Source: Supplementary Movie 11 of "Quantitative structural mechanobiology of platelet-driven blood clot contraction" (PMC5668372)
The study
The authors clot human platelet-rich plasma from healthy donors with calcium and thrombin. They follow platelets and fibrin by time-lapse confocal microscopy and measure clot mechanics by rheometry, with and without inhibitors of myosin II or of platelet-fibrin binding.

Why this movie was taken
It belongs to a set of 3D reconstructions of the same kind of clot from different viewpoints, made from confocal z-stacks about 35 µm deep. This one is a side view; no inhibitor is mentioned. Platelets are green (calcein) and fibrin is red (Alexa Fluor 594-labelled fibrinogen); overlap looks yellow. White lines outline the imaged box. The file description places the field in the clot interior; other movies of the set are near the clot edge, and the position is not certain from the frames. The glass may have been Triton X-100 coated to prevent fibrin attachment (unsure for this movie). Scale bar 20 µm. The printed clock runs from 0 to about 40.5 min; 59 frames, so about 42 s apart if evenly spaced.

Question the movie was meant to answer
How, if at all, do the fibrin network and its platelets change in arrangement and position over time, and is this alike throughout the imaged volume?

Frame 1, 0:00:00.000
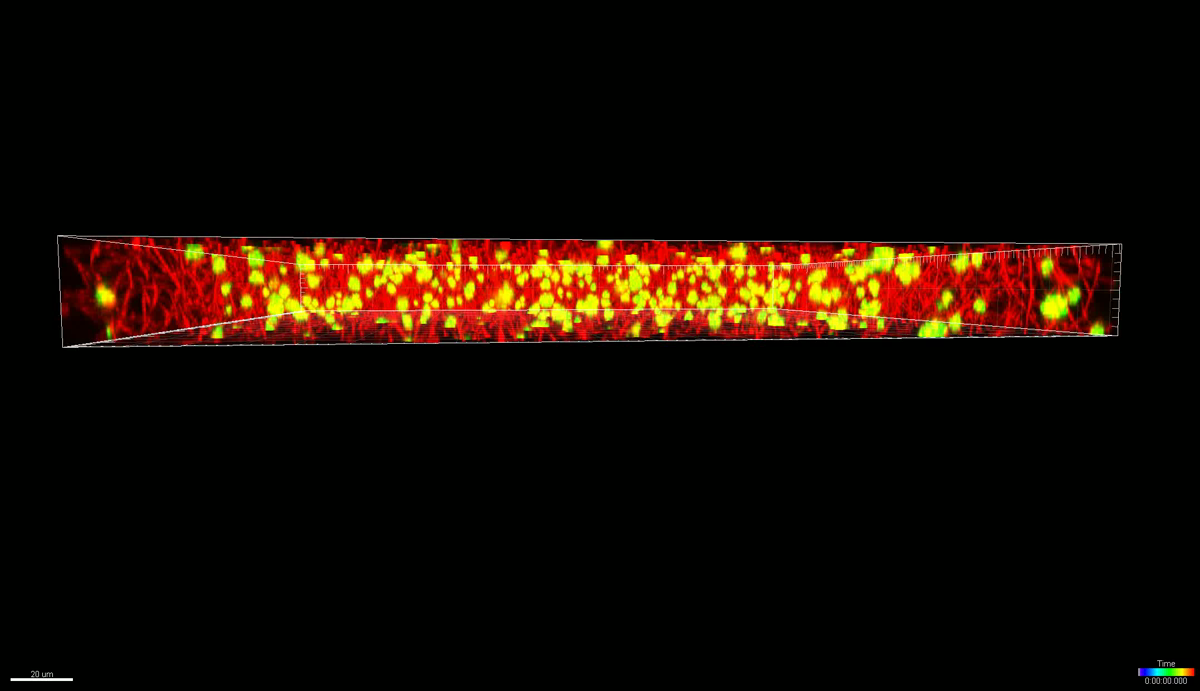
This is a young platelet-rich plasma clot, a soft fibrin gel with contractile cells embedded in it. Thrombin cuts fibrinogen into fibrin, which polymerises into branching fibres, and it also activates the platelets. From other work, activated platelets bind fibrin through integrin αIIbβ3, extend filopodia and pull fibres inward with actin and myosin II. Many small pulls, carried through a connected network, stiffen the clot and can shrink it. The movie asks whether that pulling rearranges fibrin and platelets equally through the depth, or whether the boundaries matter: a network held at its edges can build tension without moving much, whereas a free edge can be drawn in.

At clock zero the gel has already formed, so this is not the moment of thrombin addition. Labelled fibrin spans the full imaged depth as a fine mesh, with separate fibres and open pores visible at the two ends. Calcein-retaining, hence probably intact, platelets sit throughout as single rounded cells and small clusters, with no large aggregates. Their overlap with fibrin fits attachment but may partly be projection through the volume, which also makes the middle look more crowded. No dense fibrin has gathered around the platelets and no boundary has pulled away, so large-scale contraction is not yet evident.

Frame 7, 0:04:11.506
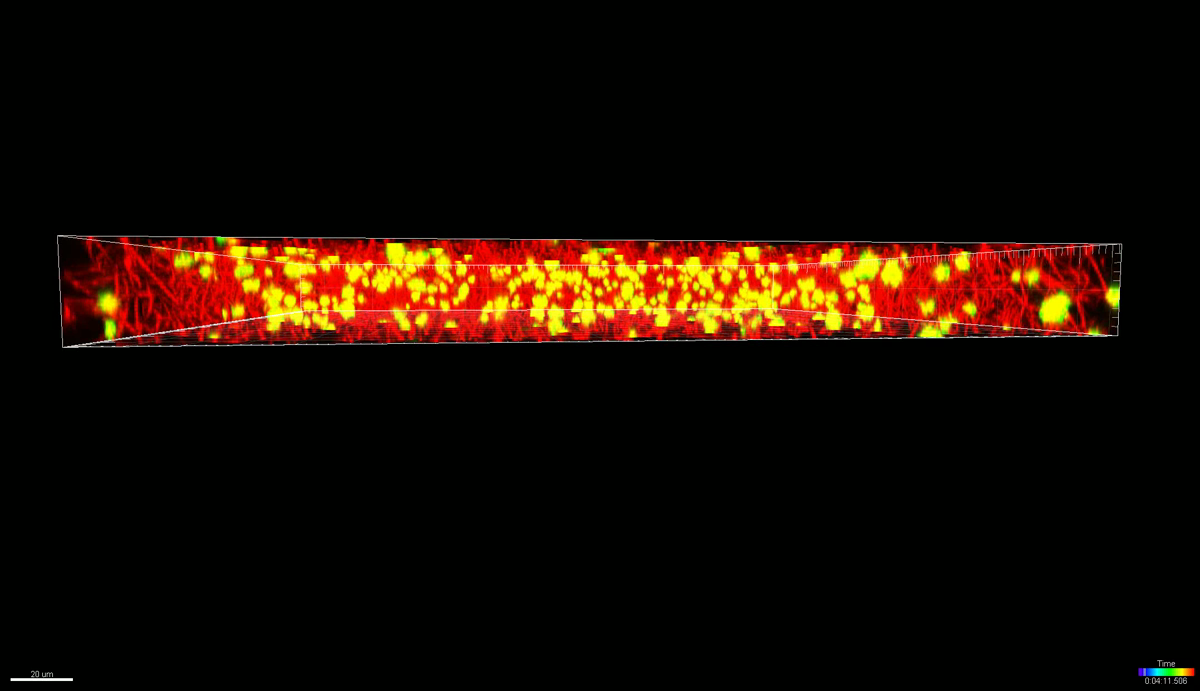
Platelets are already drawing their surroundings together, in every part of the imaged volume. Platelets at both ends and in the middle creep steadily in the same sideways direction, but by an amount that grows with height: about 1 µm near the lower face, 2–2.5 µm at mid-depth and 3.5 µm near the upper face in four minutes. They also sink, by about 2 µm near the upper face but less than half a micrometre near the lower one, so the layers come closer together. Stage or focus drift would move all layers alike. The gel is probably held at or below its lower face while the pulling network above is sheared and compacted.

A platelet cluster near one corner close to the viewer draws in its side lobe and becomes a compact mass, probably because its cells pull on each other and on shared fibrin through myosin II; another platelet enters from outside beside it. Fibrin brightens across the whole network and overlaps more with platelets, while calcein does not fade. This fits continued fibrin assembly and gathering of fibrin onto platelet surfaces, which the overlap cannot separate. Fibres and pores remain distinct at the ends, so bulk compaction is still slight.

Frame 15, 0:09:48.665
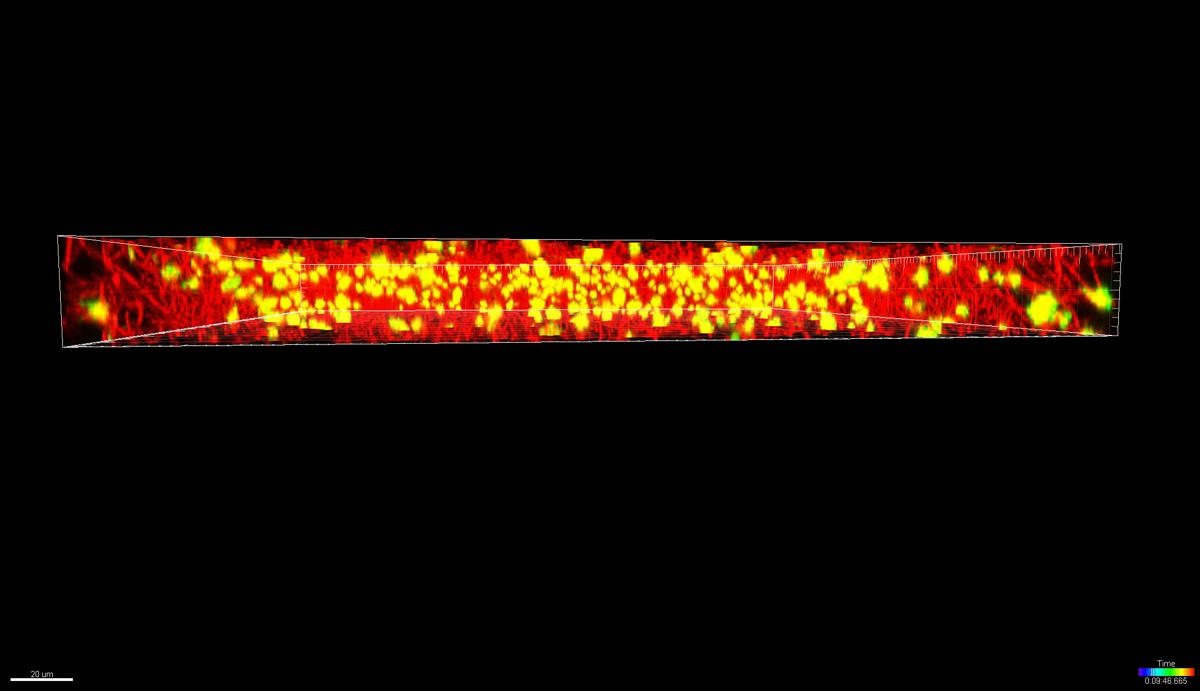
The clot keeps shearing and compacting as a connected material, at nearly the same pace, with local rearrangement on top. Upper platelets advance about 3 µm and sink about 2 µm in five and a half minutes, whereas those near the lower face move only about 1 µm sideways and hardly sink. Both ends and the middle move in the same direction, which for one end is outward from the field, so this is not convergence on a centre within the box. A steady pull from clot outside the box, against a held lower side, is one likely cause. Sinking is weakest near the corner where the compact cluster lies.

That cluster draws away from a small platelet that lags at its side, and the platelet that entered from outside becomes elongated, probably because attached fibres are under tension. Open spaces beside both widen as fibrin shifts, but the mesh stays continuous. Myosin II contraction would explain this, though no inhibitor comparison is shown here.

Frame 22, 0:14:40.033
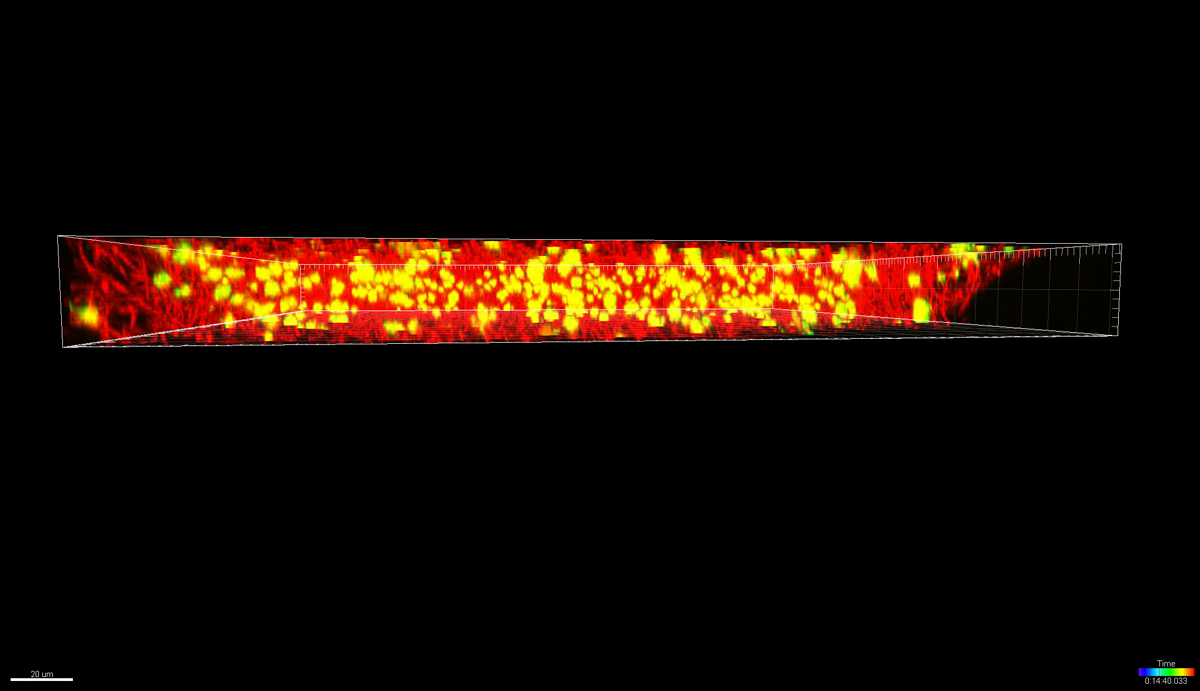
The clot has lost its hold at one near corner of the imaged volume, and a free edge now sweeps inward. Slow creep continues for roughly the first minute and a half, then quickens, and from about 12½ minutes fibrin and platelets together vacate tens of micrometres of that corner, leaving no visible fibres behind. The edge withdraws farther near the lower face, leaving an undercut slope.

The compact cluster near the corner moves about 12 µm sideways into the clot, about 8 µm away from the viewer and about 10 µm upward, mostly within two minutes, so the clot peels up as it retracts. Platelets near the lower face there are swept inward too. Local anchorage has probably failed, releasing tension stored by platelet contraction. Whether fibres broke, detached from the glass or an outside edge arrived cannot be told. Pores close as the retracting mesh crowds together, although its movement away from the viewer exaggerates this.

At the opposite end platelets drift only another 1–2 µm the same way, out of the box, so the release has hardly reached them. Layers there still sink slightly while the free corner lifts.

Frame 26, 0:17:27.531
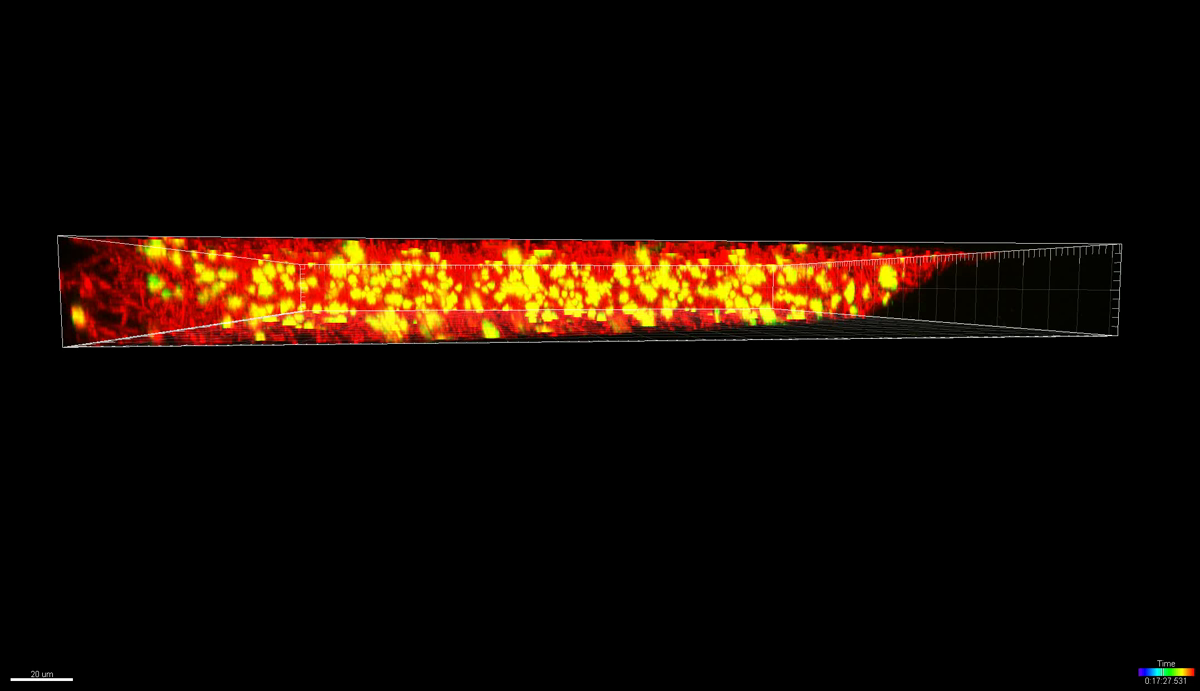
Retraction of the free corner continues but is slowing, as expected if much of the stored tension was released in the first slip and platelets now keep pulling on a partly relaxed network. Seen from this side the edge withdraws roughly another 20 µm, most of it in the first half of the interval, and fibrin and platelets still travel together. A bright platelet cluster close to the edge moves inward at a nearly steady rate while rising by about 5 µm, and its lift slows after the first minute and a half.

The undercut spreads inward along the lower face, so the clot peels upward as well as shortening. Small platelets that were not visible before appear at its underside and rise with it, some drawn out into spindles. They probably come from below the imaged volume, so that lower face may not be the glass, and the earlier idea of anchorage there is uncertain. The cluster that had risen to the upper face disappears, probably carried out through the top.

Platelets crowd toward the formerly fibrin-rich rim, which fits compaction, though the rim also lies farther from the viewer now. Far from the free corner, platelets shift only about 1 µm sideways and do not lift, and the mesh at the opposite end stays open, so contraction remains local.

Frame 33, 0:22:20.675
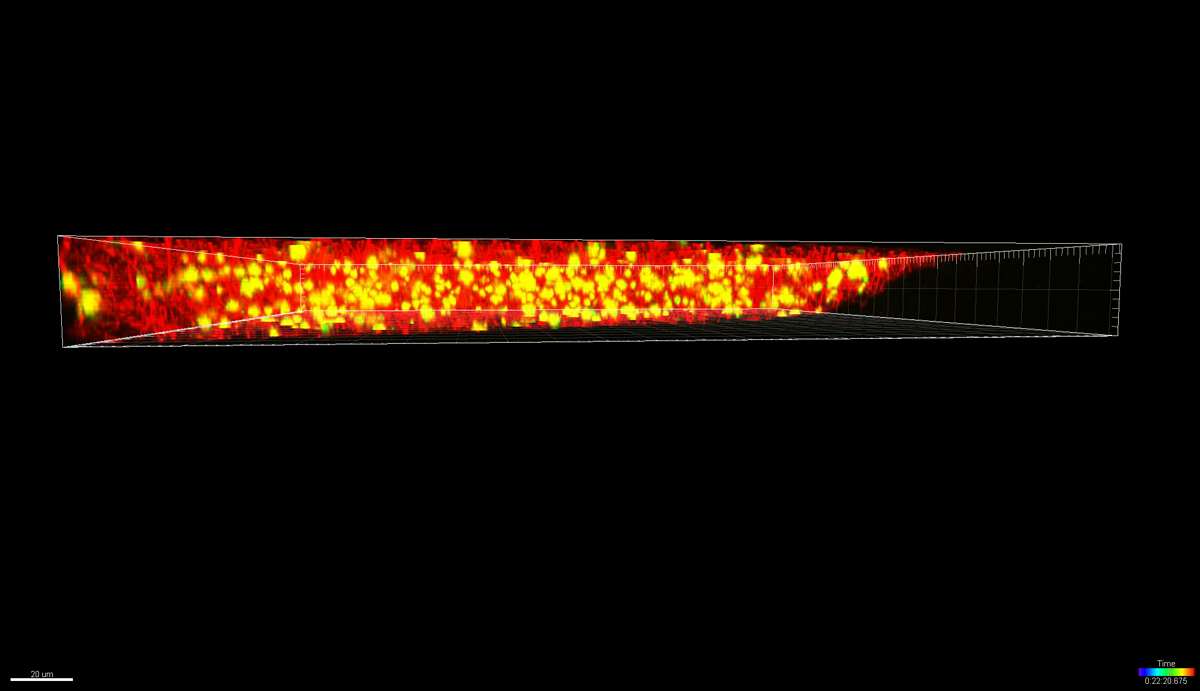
The clot has moved from fast recoil to slow, steady contraction. Seen from this side, the free edge retreats by only about another 10 µm in nearly five minutes. This fits platelets still pulling through myosin II after the stored tension has dropped, against a denser network that resists more.

Movement is graded through the volume rather than shared: platelets close to the near face shift by several micrometres, while those in the far part move only about 1 µm. The pull released at the free corner is thus probably transmitted along the near side first.

At the opposite end, a bright platelet or small cluster enters low on the near side, then travels outward by about 9 µm and upward by about 4 µm at a fairly even rate, with a strand trailing beneath it that is probably taut fibrin. Another moves out ahead of it. Most platelets around them do not rise, so this lift is local. The undercut also spreads toward the middle.

The mesh that had stayed open there now looks more closely packed, which fits compaction, although denser clot carried into view would look the same.

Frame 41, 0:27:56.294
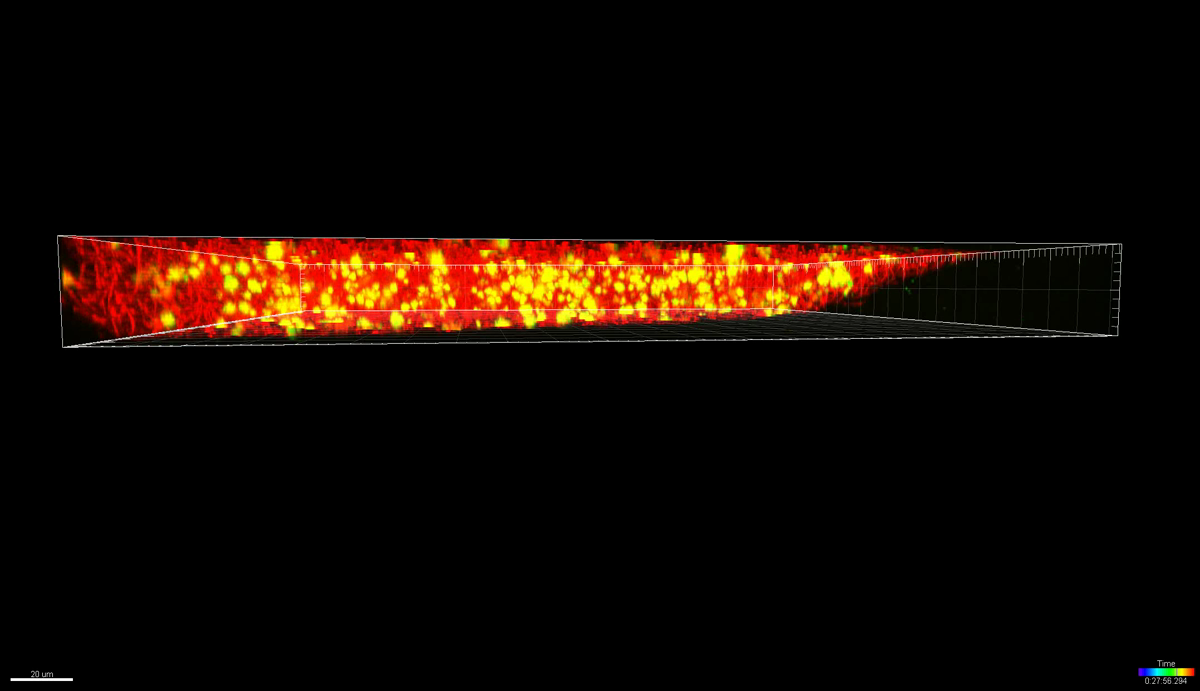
Contraction is slowing and its movement stays uneven through the volume. Platelets near the free corner shift about 4 µm in the same direction as before and those near the upper face about 3 µm, while platelets near the lower face or in the far corner move half a micrometre or so. The network is therefore still being sheared, not simply carried as one block. At the opposite end the bright platelet leaves the box early on, and a smaller one near the lower face follows it quickly at first, then at about half that pace or less. Platelets may be nearing the point where their myosin II pull is balanced by the tightened network.

Behind the departing platelet, the near corner holds few bright platelets and shows distinct, curved fibres, some steeply oriented, with an empty space beneath. The line of sight crosses little clot there, so its openness beside the crowded middle is largely projection.

At the free edge the underside retreats slightly farther, but the thin upper rim stops withdrawing at about 24–25 minutes and then reaches back out by nearly 10 µm. Platelets near it begin to sink by about 1 µm, so the overhang is probably being lowered into view. Faint calcein specks in the vacated space may be unattached platelets or fragments.

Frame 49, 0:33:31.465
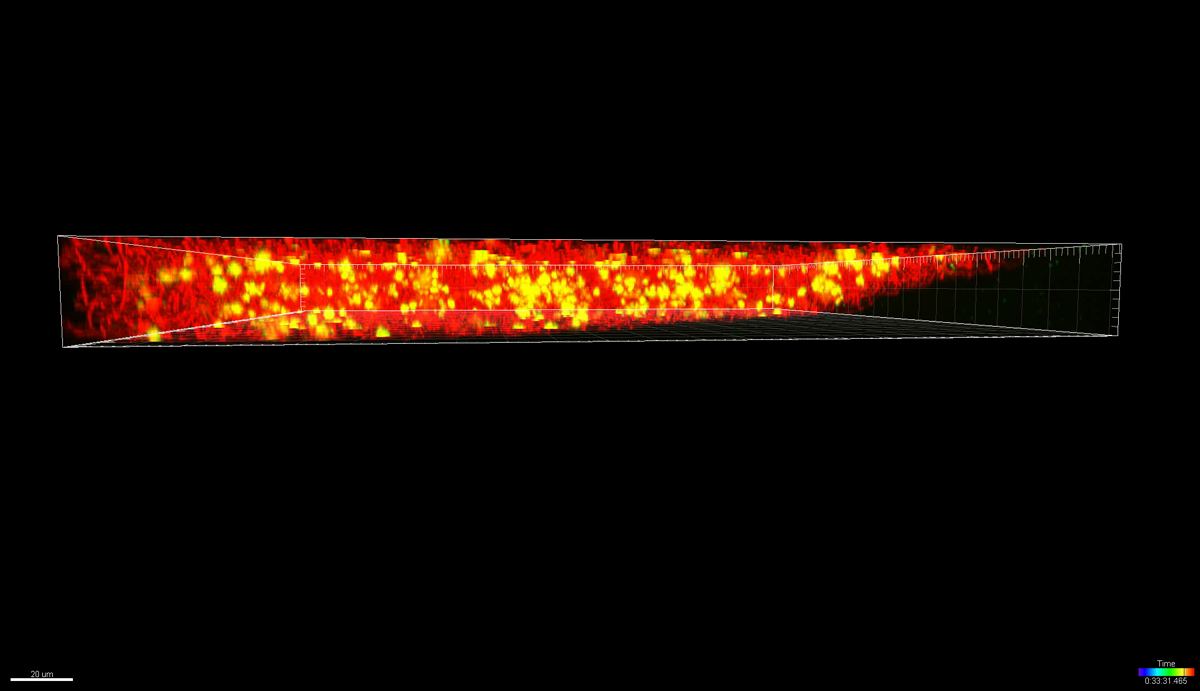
The free corner of the clot now sinks at least as much as it contracts. Platelets there come down by about 3 µm while moving only 2–3 µm sideways, whereas platelets in the far part sink and shift by little more than half a micrometre. The bright one near the lower face, at the end being hauled out, descends steadily by about 3–4 µm. Sinking this uneven cannot be focus drift alone; settling of the detached overhang or pulling from below would explain it better.

At the free corner, fibrin and platelets appear under the upper face and the rim reaches farther out. The overhanging clot has probably been lowered into view rather than spreading or growing.

At the opposite end, the near mesh moves outward and shows curved fibres around open spaces. They lie close to the viewer with little clot along the line of sight, so they need not be looser than the rest. Platelets also dim in calcein while fibrin stays bright, leaving some as mainly fibrin-coated bodies; bleaching or dye leakage is likely, so dimming does not show that platelets left.

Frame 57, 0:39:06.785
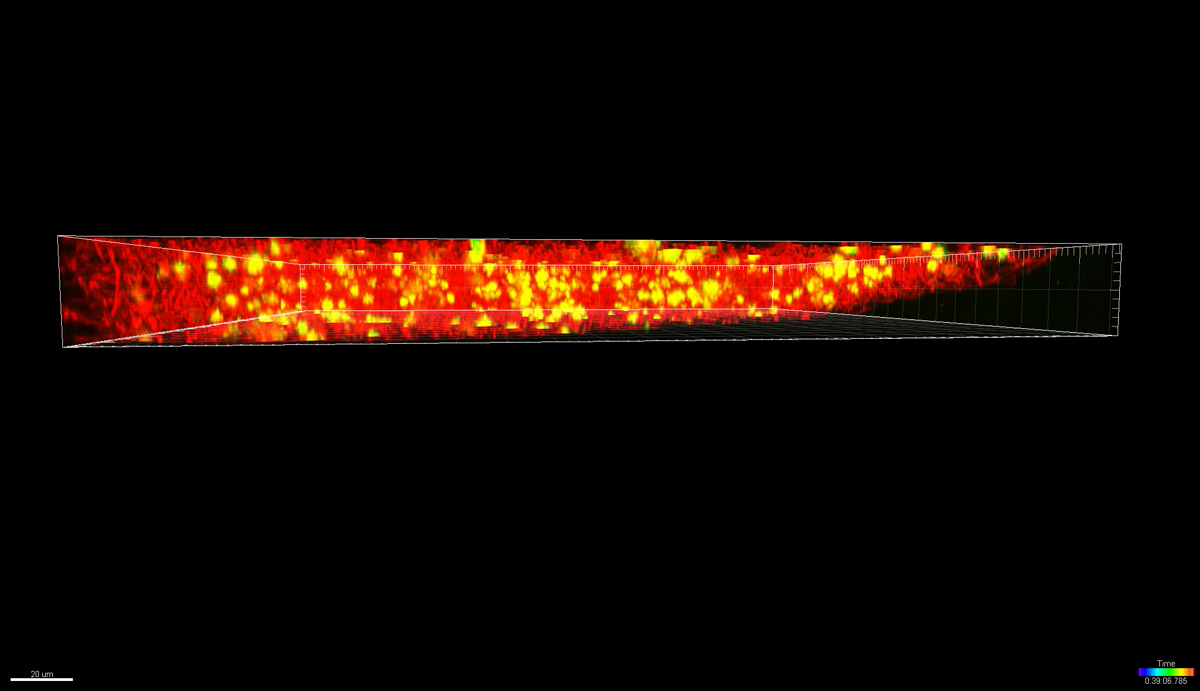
The clot is close to a mechanical standstill sideways: platelets on the near side move only about 1–2 µm in the same direction in over five minutes, and those farther away less than a micrometre. Pull and network resistance are probably nearly balanced, although a slow creep remains.

Vertical motion is now opposite in different places. Until about 37–38 minutes, platelets in the middle and the far part rise by 1–2 µm while the free corner hardly moves or sinks slightly; then the rise stops, and the free corner sinks by about 2 µm. Focus drift would move all parts alike, so the clot is probably tilting or flexing as its overhang settles or is pulled from below. New platelets and fibrin come down through the upper face near the free corner, and the rim reaches farther out, so this is not evidence of growth or re-expansion.

At the hauled-out end the bright platelet fades at the lower face, as calcein dims in platelets across the clot. The curved fibres there still border open spaces and move outward only slightly, so the network seems to be holding its arrangement.

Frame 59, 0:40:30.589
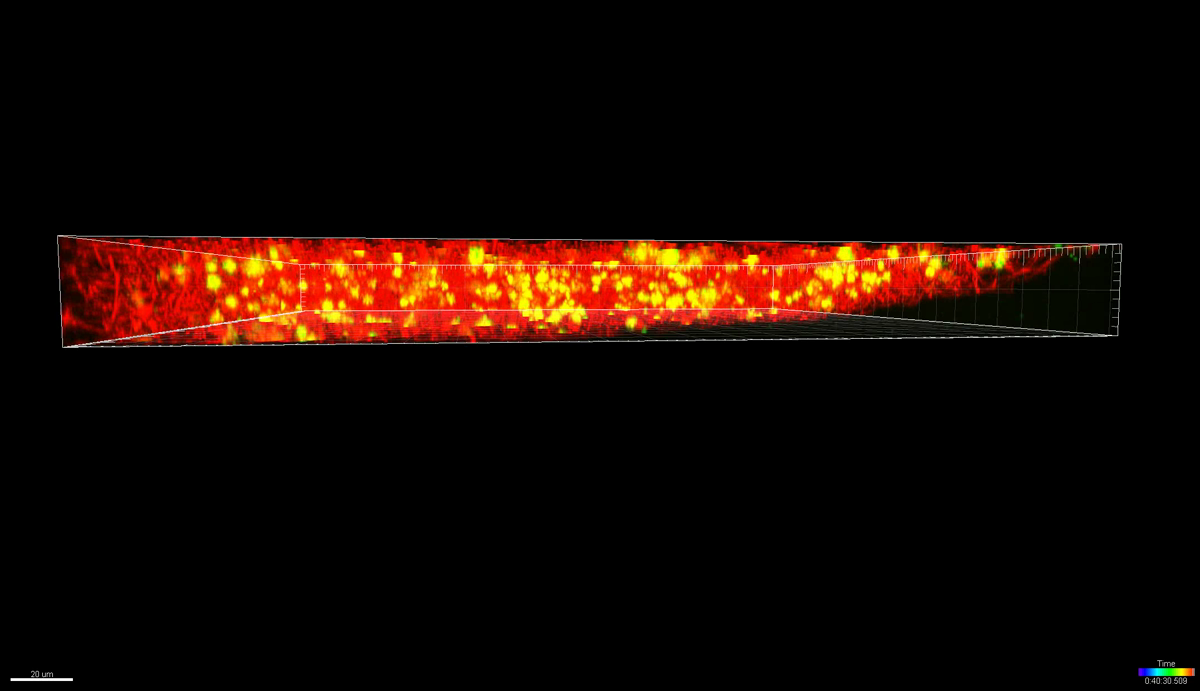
The clot has almost stopped moving sideways: over these 84 seconds its platelets keep their neighbours and shift by well under a micrometre. Sinking continues but is uneven, about 1.5 µm at the free corner and half a micrometre or less elsewhere, so lowering of the overhang still outweighs contraction, and focus drift can account for only a small part.

At the free corner, more of the overhanging rim enters from above, revealing separate fibrin strands that arch around open gaps and a few small platelets or fragments with little fibrin overlap. The outer rim therefore looks looser than the clot behind it, where the line of sight also crosses more material.

Over the movie, fibrin and platelets moved together as a connected network: slow, height-graded shear and compaction, abrupt retraction from one corner, then decelerating creep. The response differed through the volume, strongest near the free corner and above a less mobile lower layer, probably because platelet pull met uneven boundary restraint. Without an inhibitor, myosin II's role remains inferred.

